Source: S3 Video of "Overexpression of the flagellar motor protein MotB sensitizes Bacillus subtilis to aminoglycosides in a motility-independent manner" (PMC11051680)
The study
MotA and MotB form a proton-driven complex that rotates the flagella. The authors delete or overexpress these proteins in B. subtilis and test survival on antibiotics, including aminoglycosides, and motility.

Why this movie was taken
It is one of four example videos, one per strain, from the single-cell motility assay. This strain lacks motB and carries the empty vector (ΔmotB/EV). Overnight culture was mixed with fresh LB (1 mM IPTG) in a small chamber between coverslips and imaged with a 100× objective at 5 frames per second for 20 s. The file repeats frames: 599 frames, about 100 distinct. Left: bright-field view of the cells, no fluorescent marker. Right: the same field as analysed by TrackMate, with detected cells (apparently the magenta circles) and trajectories (coloured lines; the colour code is not explained). Scale bar 10 µm. No clock is printed.

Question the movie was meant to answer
How do individual cells of this strain move in liquid medium, and how far do they travel?

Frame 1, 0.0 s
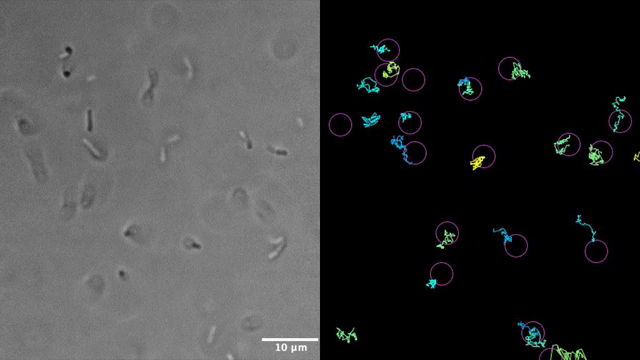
These *Bacillus subtilis* rods lack MotB, so they should carry flagella that cannot be driven normally. In wild-type cells, MotA and MotB form stator units around each flagellar motor: MotB anchors the unit to the peptidoglycan, and protons flowing through the complex push MotA against the rotor. The rotating filaments bundle and propel the cell, typically at tens of micrometres per second in other work. Without MotB, MotA cannot form a working stator, and the empty vector supplies no replacement even with IPTG. B. subtilis also has a sodium-driven stator, MotPS, but it usually contributes little to swimming. The assay asks how much movement remains.

The cells are suspended at different depths, some sharp and others blurred, so many are probably free in the liquid. Several are joined end to end, some bent at the junction, as expected for sisters that have not separated after division.

One frame cannot show motion, but the tracks are already drawn, apparently from the whole recording. Most are tangles only a few micrometres across that double back repeatedly, as expected for rods jostled by Brownian motion rather than propelled. A few are more drawn out, perhaps through diffusion or slight flow. Flagella are not visible, so their presence is assumed.

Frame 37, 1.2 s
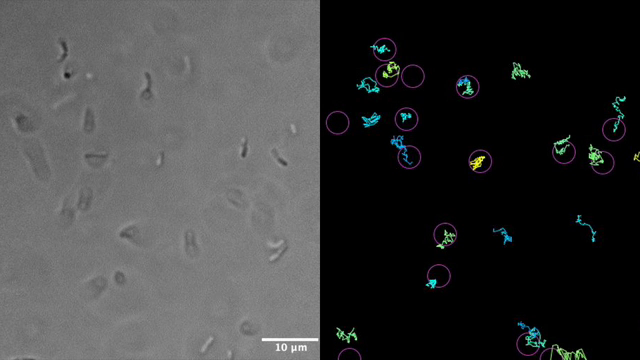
The cells are jostled and turned in place rather than swimming, as expected when no working MotAB stators drive the flagella. Over 1.2 s most followed cells shift by only about 0.4-1.1 µm and the furthest by about 1.9 µm, whereas swimming B. subtilis in other work averages about 16-23 µm/s (PMC9069135) and would cover roughly 20-30 µm. Most cells share a slight sideways shift of under 1 µm, so weak drift of the liquid probably adds to Brownian motion.

Reorientation is clearer than travel: one rod left of centre pivots by about 40°, mostly in the first 0.4-0.6 s, and then stays roughly level. Below the centre, a cell first seen partly end-on tips over into a blurred, elongated profile. Thermal collisions are enough to explain the small shifts. The pivot is quick for a rod about 4 µm long, although tilting in depth can exaggerate it, so local shear or weak residual motor activity cannot be excluded.

TrackMate loses the tipping cell and two others, although cells remain visible at all three places. Turning or leaving focus can therefore cut a track short, so a short track need not mean a cell that stopped.

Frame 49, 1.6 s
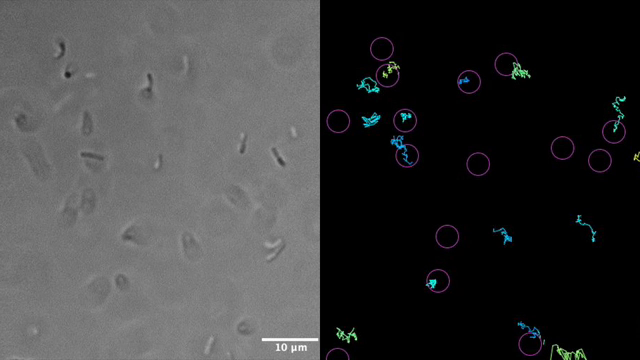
The cells keep jittering and rolling without going anywhere, still as expected for rods with no MotAB stators to drive their flagella. Over 0.4 s most shift by less than about 1 µm. The rod right of centre moves just under 1 µm and looks longer, probably because it is turning into the focal plane. The level rod left of centre tilts slightly and sharpens, so it is probably changing depth or pitch too. Below the centre, a cell foreshortens towards end-on at 1.4 s, then lengthens and tilts by 1.6 s. Such quick, reversible turning fits thermal rotation, though weak motor activity cannot be excluded.

Within this interval TrackMate detects that last cell only while it is compact, so pose probably affects which cells are measured. At 1.6 s several tracks vanish although their cells remain visible and circled, so their absence says nothing about whether those cells moved.

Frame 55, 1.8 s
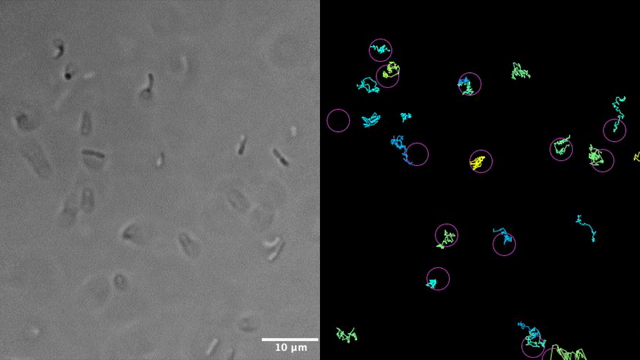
The cells still show no propulsion, only the small shifts and rolling expected of rods in liquid without MotAB-driven flagella. Over 0.2 s most move by about half a micrometre or less, in differing directions, which fits Brownian jostling better than flow. The small cell near the centre shifts and tilts slightly, while the cell below the centre stays elongated and sharpens, probably as it drifts towards focus; TrackMate now circles it, so focus as well as pose probably decides detection.

The level rod barely moves, yet its detected position jumps about 1.8 µm from one half to the other. This rod may be a single long cell or an unseparated pair of sisters; either way the detection can switch along it, so some zigzag in a track need not be travel.

The tracks missing at 1.6 s are all drawn again, unchanged, so that gap was a lapse of the display. The compact tangles, about 2-4 µm across, must include positions from other times.

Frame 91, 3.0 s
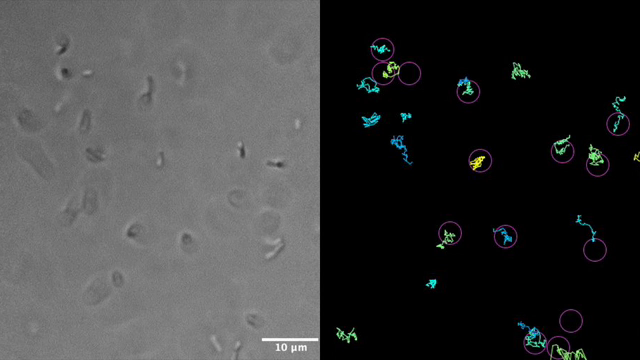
The cells still wander and turn without swimming, as expected with no MotAB stators. Over 1.2 s, the ones I can follow end only about 0.2-1.4 µm from where they began, in differing directions. Steady propulsion would carry a cell about six times as far in 1.2 s as in 0.2 s, whereas the typical shift has only about doubled, as the slower spread of a random walk predicts.

Rotation again outpaces travel. The oblique rod at the right pivots by about 40°, mostly by 2.4 s, then stays nearly level. The cell below the centre foreshortens towards end-on. The level rod left of centre blurs after 2.6 s, probably tipping or drifting out of focus, and loses its detection. At 2.0 s TrackMate circles both ends of this rod at once, which shows that one long body can yield two detections but does not show that it is a pair.

The drawn tracks do not grow, so they were laid down from other parts of the recording and do not show where a cell is heading now.

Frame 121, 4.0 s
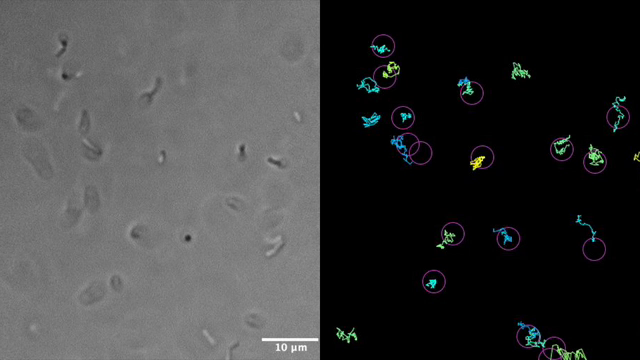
The cells keep drifting and turning without swimming, as expected without MotAB stators. Over 1.0 s most of those I can follow shift by about 0.4-1.1 µm, in differing directions; the rod near the lower edge moves furthest, about 1.6 µm, still within what diffusion could produce.

Turning in depth is the clearest change. The cell below the centre shrinks from a blurred oval to a compact dark spot by 3.5 s and holds that shape, so it is probably standing end-on while barely shifting sideways. The level rod at the right tilts by about 20-25°, mostly near the end. The rod left of centre resharpens at an oblique angle, and TrackMate again circles both halves, about 2.7 µm apart, so its lost detection reflected pose or focus. The bent pair above the centre swings as a unit and comes into sharper focus. Thermal torque could account for these turns, though weak residual motor activity remains possible.

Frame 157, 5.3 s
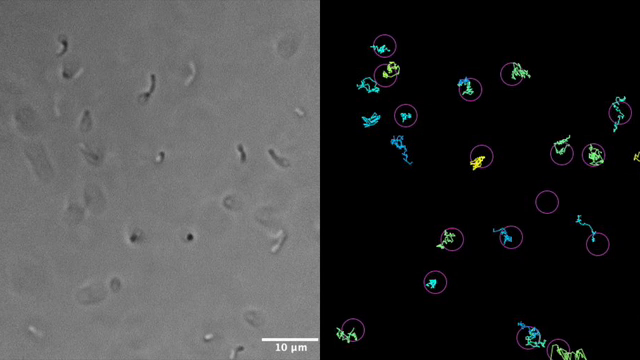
The cells still wander and turn without propulsion, consistent with the missing MotAB stators. Over 1.3 s, detected positions mostly end within about 1.1 µm of where they began, in differing directions. The interval is six times longer than a single 0.2 s step, yet the typical net shift, about 0.6 µm, is only about twice as large, close to what a random walk predicts and far below steady swimming.

The compact cell below the centre stays nearly end-on, so thermal rotation need not reorient a rod noticeably in every second. Near the lower edge, another rod shortens to a bright spot by 5.1 s, then begins to lengthen at a new angle, probably having pitched steeply. The rod at the right tilts further, and a blurred cell near the top sharpens into a curved rod, probably by drifting into focus; TrackMate then detects it.

The oval cell right of centre is circled from 4.6 s but has no drawn track, and some circled cells lie off their nearest tracks. The drawn paths therefore probably omit some trajectories, and some may cover only part of a cell's record.

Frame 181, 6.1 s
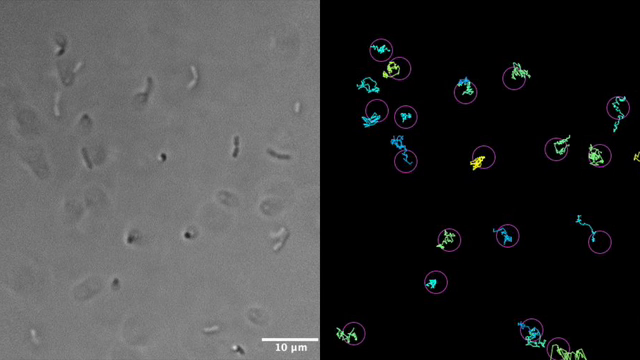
The cells still turn and jitter without swimming, consistent with flagella lacking MotAB stators. Over 0.8 s most detected positions shift by about 0.1-1.4 µm in differing directions. Near the top left, one detection moves about 2.7 µm because it passes from a dark cell that blurs into a ring to the bright small rod beside it. The small rod lay several micrometres away at the start and reached this cell only by about 4 s, so these are probably two separate cells overlapping in depth, and the step is mostly not travel.

Cells tip both ways in depth, as expected of undirected thermal torque. The short cell near the centre shrinks to a compact spot by about 5.7 s, probably turning end-on, while the one below it begins to tilt away from its long-held end-on pose. The rod left of centre sharpens and is detected again; a rounded, blurred body now lies clear of its flank, so the dark shading under the rod earlier probably came from a second cell at another depth. The oblique rod at the right swings back toward level, and the small rod at the far right rotates to upright, mostly by 5.7 s.

The oval cell right of centre loses its circle by 5.5 s though still visible; its missing track may reflect filtering of brief detections.

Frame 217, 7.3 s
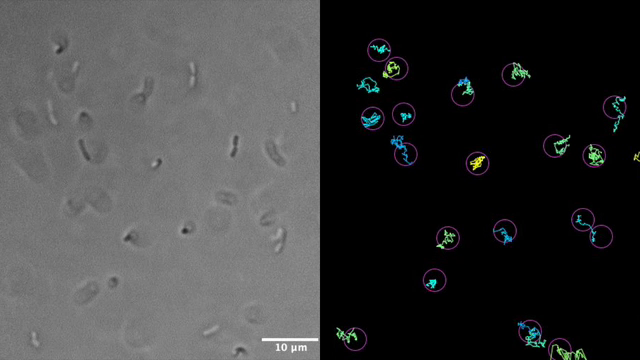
The cells still jostle and roll without swimming, as expected without MotAB stators. Over 1.2 s, detected positions shift by about 0.3-1.6 µm, with no cell holding a sustained course; many shifts share a slight sideways component, so weak drift may add to Brownian motion.

Turning dominates again. The oblique rod at the right blurs by 6.5 s and pivots by roughly 40°, probably also changing depth. The short cell near the centre lengthens from its end-on spot into an oblique rod, so part of its 1.6 µm shift is reorientation. The curved rod near the top now looks nearly straight; it has probably rolled so that its bend faces the viewer edge-on, as its rigid wall is unlikely to straighten this fast.

A second oval cell, nearer the bent pair at the right than the one circled earlier, sharpens from a blur and is first circled at 6.3 s. It lies near one end of a drawn-out track, with the bent pair near the other end. Both are circled at 7.3 s, so they are separate detections, and that path need not record where either cell is now.

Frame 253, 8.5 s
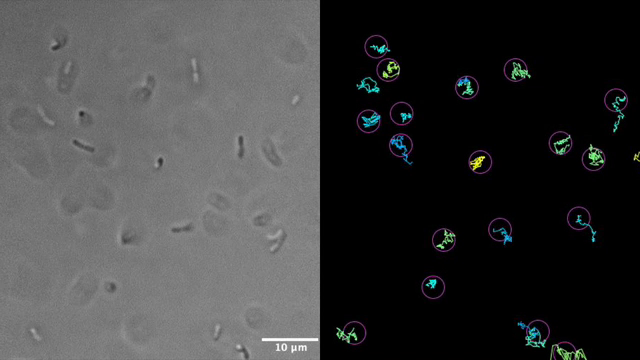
The cells again turn far more than they travel, as expected without MotAB stators: over 1.2 s most detected positions shift about 0.4-1.4 µm in differing directions. The largest shift, about 1.8 µm, belongs to the rod left of centre, which also pivots by roughly 50° toward level, nearly all after 7.7 s. The rod near the lower edge turns from nearly level to steep, largely by 7.9 s.

The cell below the centre lengthens briefly, returns to a compact spot at 7.7 s, then tips nearly level by 8.5 s, revealing a waist that suggests unseparated sisters. Both this turn and the pivot of the rod left of centre are quick for thermal rotation of bodies about 4 µm long. Shallow focus may have hidden the tipping cell's far end and exaggerated its turn, but local flow or weak motor activity remains possible.

TrackMate often circles only one of the blurred oval cell and the bent pair beside it, though both stay visible, and it circles both at 8.3 s. Such gaps reflect focus rather than stopped cells. The small, curved steps of the drawn path nearby argue against a single jump from one cell to the other.

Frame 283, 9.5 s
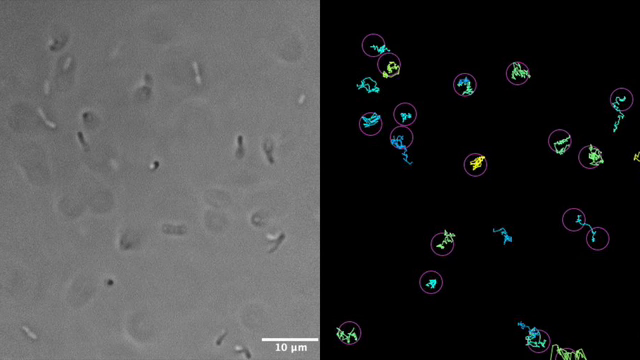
The cells still diffuse and turn without propulsion, consistent with absent MotAB stators: over 1.0 s most detected positions shift only about 0.4-1.5 µm in differing directions. The rod left of centre pivots by about 45°, mostly after 9.0 s, while its detected position moves about 1.5 µm. After its quick tip, the cell below the centre stays close to level and then fades to a broad outline, losing its circle. It does not keep rotating, which weakens the motor-driven explanation without excluding it.

Cells also move in depth. The rod near the lower edge fades and changes from bright to dark, probably by crossing the focal plane, and its detection shifts furthest, about 1.8 µm. An uncircled rod near the top left comes into focus from about 9.0 s.

The oval cell and the neighbouring bent pair are now circled together in every frame from 8.9 s, so TrackMate treats them as two cells. The single drawn-out path between them therefore more likely belongs to one of them at another time than to a jump between the two.

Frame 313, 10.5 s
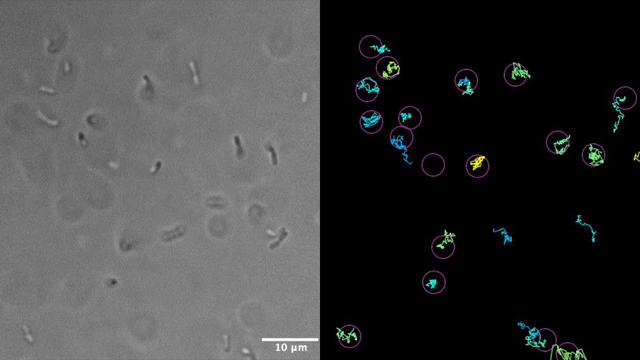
The cells still drift and turn without propulsion, as expected without MotAB stators. Over 1.0 s the followed detections end only about 0.1-1.3 µm from where they began, in differing directions.

Thermal rotation is clearest in the rod that recently came into focus near the top left, which swings from nearly upright to nearly level in several steps while barely travelling. The short cell near the centre lengthens from a compact spot after about 10.0 s, as it tips away from end-on. The rod near the lower edge turns upright and changes back from dark to bright, so it probably recrossed the focal plane. Such reversals suit diffusion better than directed swimming or settling.

The level cell below the centre now shows a clearer segmented outline, strengthening the unseparated-sisters reading, and only rocks slightly; its earlier rapid tip has not become continued rotation.

A small rod left of centre enters focus and is circled from 10.0 s without a drawn track, so counts of tracks underestimate visible cells.

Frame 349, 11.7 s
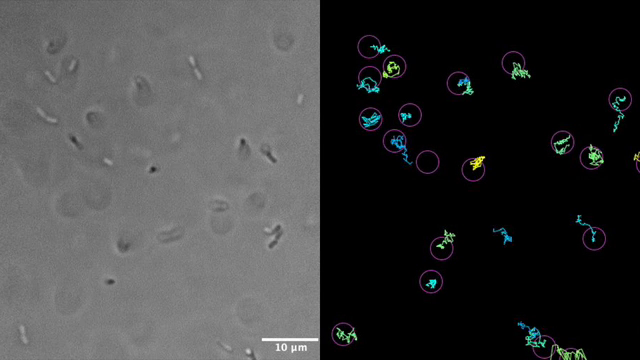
The cells still jostle and turn without directed swimming, as expected without MotAB stators: over 1.2 s most detected positions shift about 0.3-1.5 µm in differing directions. The exception is the small rod near the top left that recently came into focus. It moves about 2.3 µm, mostly one way, while pivoting from nearly level to oblique. That is far below published swimming speeds, and this rod barely travelled in the previous second, so a chance diffusive run is likely. Weak flow or residual MotPS drive remains possible.

Thermal torque probably turns the other rods: one at the right pivots by about 30°, mostly by 10.7 s, while the short cell near the centre returns to a compact, end-on spot. The segmented cell below the centre fades to a pale outline, probably drifting from focus.

Detection adds another apparent 2.2 µm shift in the upper rod as it moves toward one end; the rod itself moves much less. TrackMate also circles the pair at the right again while the neighbouring oval cell blurs uncircled, so focus continues to affect which cell is recorded.

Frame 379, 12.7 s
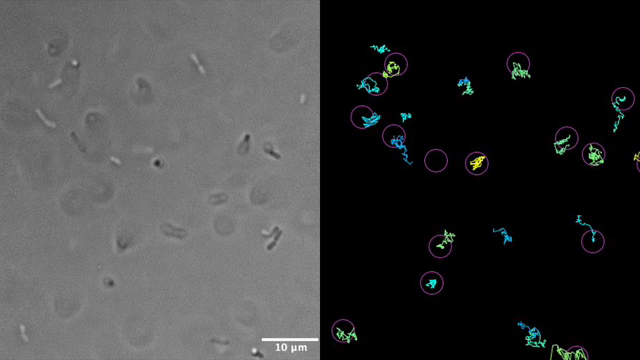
The cells are still being turned and nudged rather than propelled, as expected without MotAB stators: over 1.0 s the followed detections end about 0.3-1.5 µm from where they began. Several cells in the upper half, including blurred ones, share a slight sideways shift that the lower cells lack, so weak flow probably adds to Brownian motion.

The small rod near the top left turns most. It swings steadily from one oblique pose through upright by about 12.2 s to the opposite slant, roughly 100°, while moving only about 1.5 µm. That is large for thermal rotation in one second, although tilt in depth can exaggerate it. Local shear or weak motor activity remains possible, but the turning produces no swimming run. Its neighbour meanwhile shortens to a bright spot, probably tipping end-on.

An outlined cell right of centre is circled at 12.1-12.4 s while compact and dark, then loses detection as its outline broadens, again linking detection to pose and focus.

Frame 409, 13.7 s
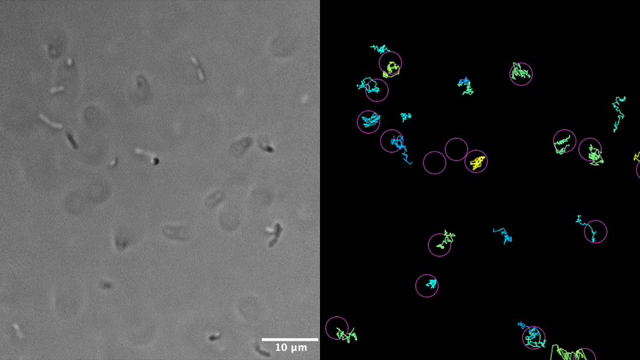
The cells still turn and drift without propulsion, as expected without MotAB stators. Over 1.0 s most detected positions shift only about 0.3-1.4 µm, in differing directions; the shared sideways drift suspected earlier is not evident, so any flow was weak or brief.

The small rod near the top left, which swung through about 100° in the previous second, now only rocks by a few tens of degrees around level. A steadily working motor would probably have kept it turning, so its swing better fits thermal rotation or brief shear, though intermittent drive remains possible.

Depth changes continue. The rod left of centre sharpens from a pale outline to a dark body by 13.2 s, and a faint level rod beside the end-on cell near the centre comes into focus and is circled from 13.6 s. Their apparent contact may be only overlap in depth. The right-hand pair's detection jumps about 2 µm toward its upper cell while the pair itself moves much less, so this step is mostly not travel.

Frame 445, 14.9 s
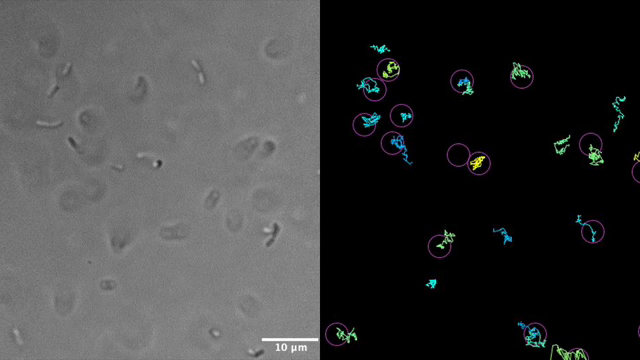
The cells keep jostling and turning without swimming, as expected without MotAB stators. Over 1.2 s, the cells that stay detected shift only about 0.3-1.4 µm, in differing directions.

Thermal torque again probably does most of the turning. The small rod near the top left stays roughly level, then pivots by about 50° after 14.5 s. Its neighbour lengthens from a bright spot, tipping back from end-on, and the curved rod below swings by about 30° toward level after 14.3 s. These starts and stops at different times suit independent collisions better than shared flow or steady motor drive.

The end-on cell near the centre and the level rod beside it remain about 4 µm apart, centre to centre, and drift slightly the same way. That favours an unseparated, sharply bent pair over the chance overlap I suggested, though 1.2 s is too short to be sure.

The small rod just left of that pair turns level and loses its circle by 14.9 s while still visible, so its track ends without its motion stopping.

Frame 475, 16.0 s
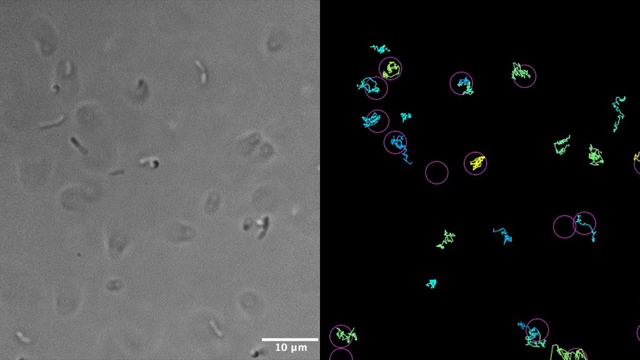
The cells still jostle and turn without sustained swimming, as expected without MotAB stators; over 1.1 s most followed detections shift only about 0.3-0.9 µm.

The exception is the bent pair at the right, which moves about 2 µm, mostly between 15.3 and 15.8 s, then briefly pauses. Meanwhile a previously broad, blurred cell on the side toward the centre drifts about 2 µm toward it and sharpens into a compact spot, probably turning end-on near focus; the oval cell circled earlier is not this one and stays blurred beside the pair. Their opposing directions argue against shared flow. Chance diffusion is likely, though local flow or weak MotPS drive could contribute. The pair's detections now run along the drawn-out path, so that path probably records the pair alone rather than joining two cells.

Thermal rotation continues: the rod near the lower edge lengthens abruptly from end-on by 15.5 s, while the small rod near the top left shortens to a spot. The curved rod below it tilts by about 30°; its 2.5 µm detection jump is mainly a switch between halves, both circled at about 15.3 s. Farther up the right side, two rods that had been fading blur into broad outlines and lose detection by 15.9 s, probably leaving the focal plane.

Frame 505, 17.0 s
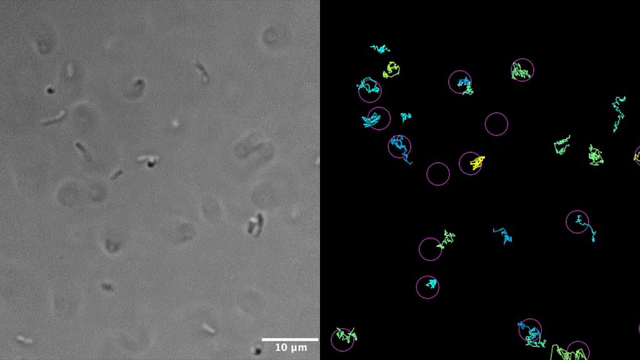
The cells still jostle and turn without swimming, as expected without MotAB stators: over 1.0 s the followed detections shift only about 0.3-1.3 µm, in differing directions.

At the right, the cell that sharpened near the bent pair keeps approaching and lengthens into an oblique rod beside it, while the oval cell stays blurred at another depth. TrackMate stops circling the arriving cell separately from 16.3 s though it remains visible, so crowding can also end a detection. The two may touch or only overlap in depth. The pair shows no second rapid run, which favours chance or brief flow over steady MotPS drive for its earlier move.

Near the centre, the end-on cell now lies under the level rod rather than at its end, so the sharply bent pair I favoured is less certain. The small rod just left of them pivots by about 30-40°, mostly after 16.8 s, probably by thermal torque. Two cells below it darken and sharpen, probably nearing focus, and regain circles at about 16.3 and 16.6 s.

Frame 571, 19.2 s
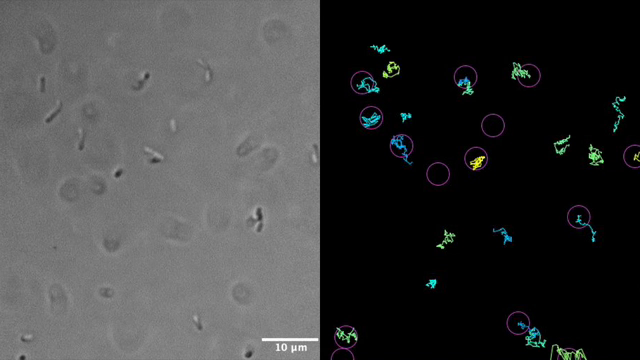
The cells end this stretch as they began the recording, wandering and turning without swimming, as expected without MotAB stators. Over 2.2 s the followed detections shift about 0-2.4 µm, little more than over earlier half-length intervals, as undirected motion predicts. The furthest-moving rod, near the lower edge, also swings from nearly level to steep, mostly by 18.1 s. The small rod near the top left tips from end-on to upright while moving about 2 µm, and the rod below the curved one pivots upright almost in place. Thermal torque probably drives these turns, though weak MotPS drive remains possible.

The level rod near the centre and the dark cell beneath it move and tilt together, reviving the unseparated-pair reading. At the right, the cell that came alongside the bent pair fades while the pair stays sharp, favouring overlap in depth over contact. Two cells below the centre lose detection though visible.

So far, no followed cell has made a sustained run; wandering has remained on a scale of micrometres.

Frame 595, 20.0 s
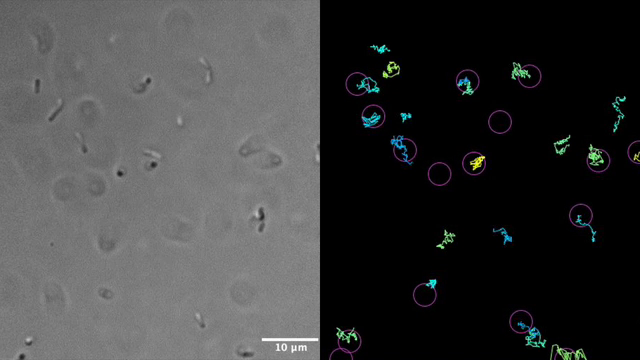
The cells still turn and jitter without swimming, as expected without MotAB stators. Over the last 0.8 s, the followed detections shift only about 0.3-1.4 µm in differing directions, similar to earlier intervals of about a second.

Thermal torque probably does most of the turning. The rod near the lower edge shortens to a compact spot at 19.6 s and is elongated again by 19.9 s, so it probably pitched steeply and tipped back while barely travelling. Another at that edge lengthens abruptly at 20.0 s. Such quick changes do not rule out weak residual MotPS drive, but they produce no run.

Near the centre, the dark cell turns nearly end-on while the level rod beside it keeps almost the same tilt. My evidence that they tilt together is therefore weaker; they may be sisters on a flexible junction or separate neighbours.

At the right, the two rods that blurred out together around 15-16 s come back toward focus, and one is circled at 20.0 s for the first time since then. One cell below the centre regains its circle by 19.5 s, so these lost detections were not stopped cells.

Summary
In swimming *B. subtilis*, MotB anchors MotA beside each flagellar motor, and proton flow through the complex turns the filament. This strain lacks MotB, so any flagella it carries should be undriven; the movie shows no flagella.

Its rods jostled, tipped and drifted from 0 to 20.0 s without a swimming run. The typical net shift was about 0.6 µm in 1 s, 0.9 µm in 2 s and 1.3 µm in 5 s. Squared displacement grew about in step with time, at about 0.7 µm²/s, and successive one-second steps did not keep their direction, as a random walk predicts.

Turning exceeded travel. One cell stood nearly end-on from about 3.5 s, then tipped level at 7.7-8.5 s and later faded out of focus. A small rod swung about 100° by 12.7 s, then only rocked until 13.7 s. A bent pair moved about 2 µm around 15.3-15.8 s, then briefly paused. Thermal collisions probably explain most of this, with weak flow possible.

Cells also crossed the focal plane, and detections came and went while the cells remained visible.

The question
Cells of this strain wander and rotate but do not visibly swim. Comparing 0.0 with 20.0 s, cells I can match ended roughly 1.5-6 µm from their starts; the bent pair at the right was among the furthest. At published mean speeds of 16-23 µm/s (PMC9069135), a swimmer would cover that in under a second.

The companion movies limit what this says about MotB. In the wild-type movie with empty vector no visible cell swims at such speeds either: the typical shift is about 0.9 µm in 1 s, the largest about 4.4 µm. The difference is persistence. Wild-type cells, and those of both MotB-overexpressing strains, tend to keep their direction from one second to the next, while cells here do not. That fits lost propulsion, but some of those cells move broadside, so flow may contribute, and each strain has one movie with few cells.

Distance is answered only partly. Drawn paths are fixed throughout, often cover part of a cell's record, and are missing for several cells followed for over 4 s. The drawn-out path at the right records the bent pair from about 10.7 s, whereas one path near the top left passes from one cell to another.

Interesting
First, some rods turned in bursts (7.7-8.5 s; about 100° by 12.7 s). This could be thermal rotation, shear or intermittent MotPS drive. I favour thermal rotation, with moderate confidence; in other work MotPS at its natural level barely supports swimming (PMC5380961). Rotational diffusion by cell length could be compared with a strain also lacking MotPS, killed cells and low-sodium medium.

Second, several cells look joined and bent, including the pair at the right throughout, whose longer arm later shows a waist and may itself be two cells. They are probably unseparated sisters; I am fairly sure for that group, less so for the pair near the centre. An apparent pair near the top left was probably two cells overlapping in depth. In other work, σD controls both motility genes and cell-separating autolysins (PMC13277317). Membrane staining, a *lytF* reporter and chain lengths across strains would test whether MotB loss matters.

Third, most followed cells stayed suspended, repeatedly changing pitch and depth, with no obvious settling or surface capture. Paralysed flagella might add drag and slow diffusion, but that is a guess. Flagellar staining and three-dimensional tracking against a flagellin-less (Δ*hag*) strain could test it.

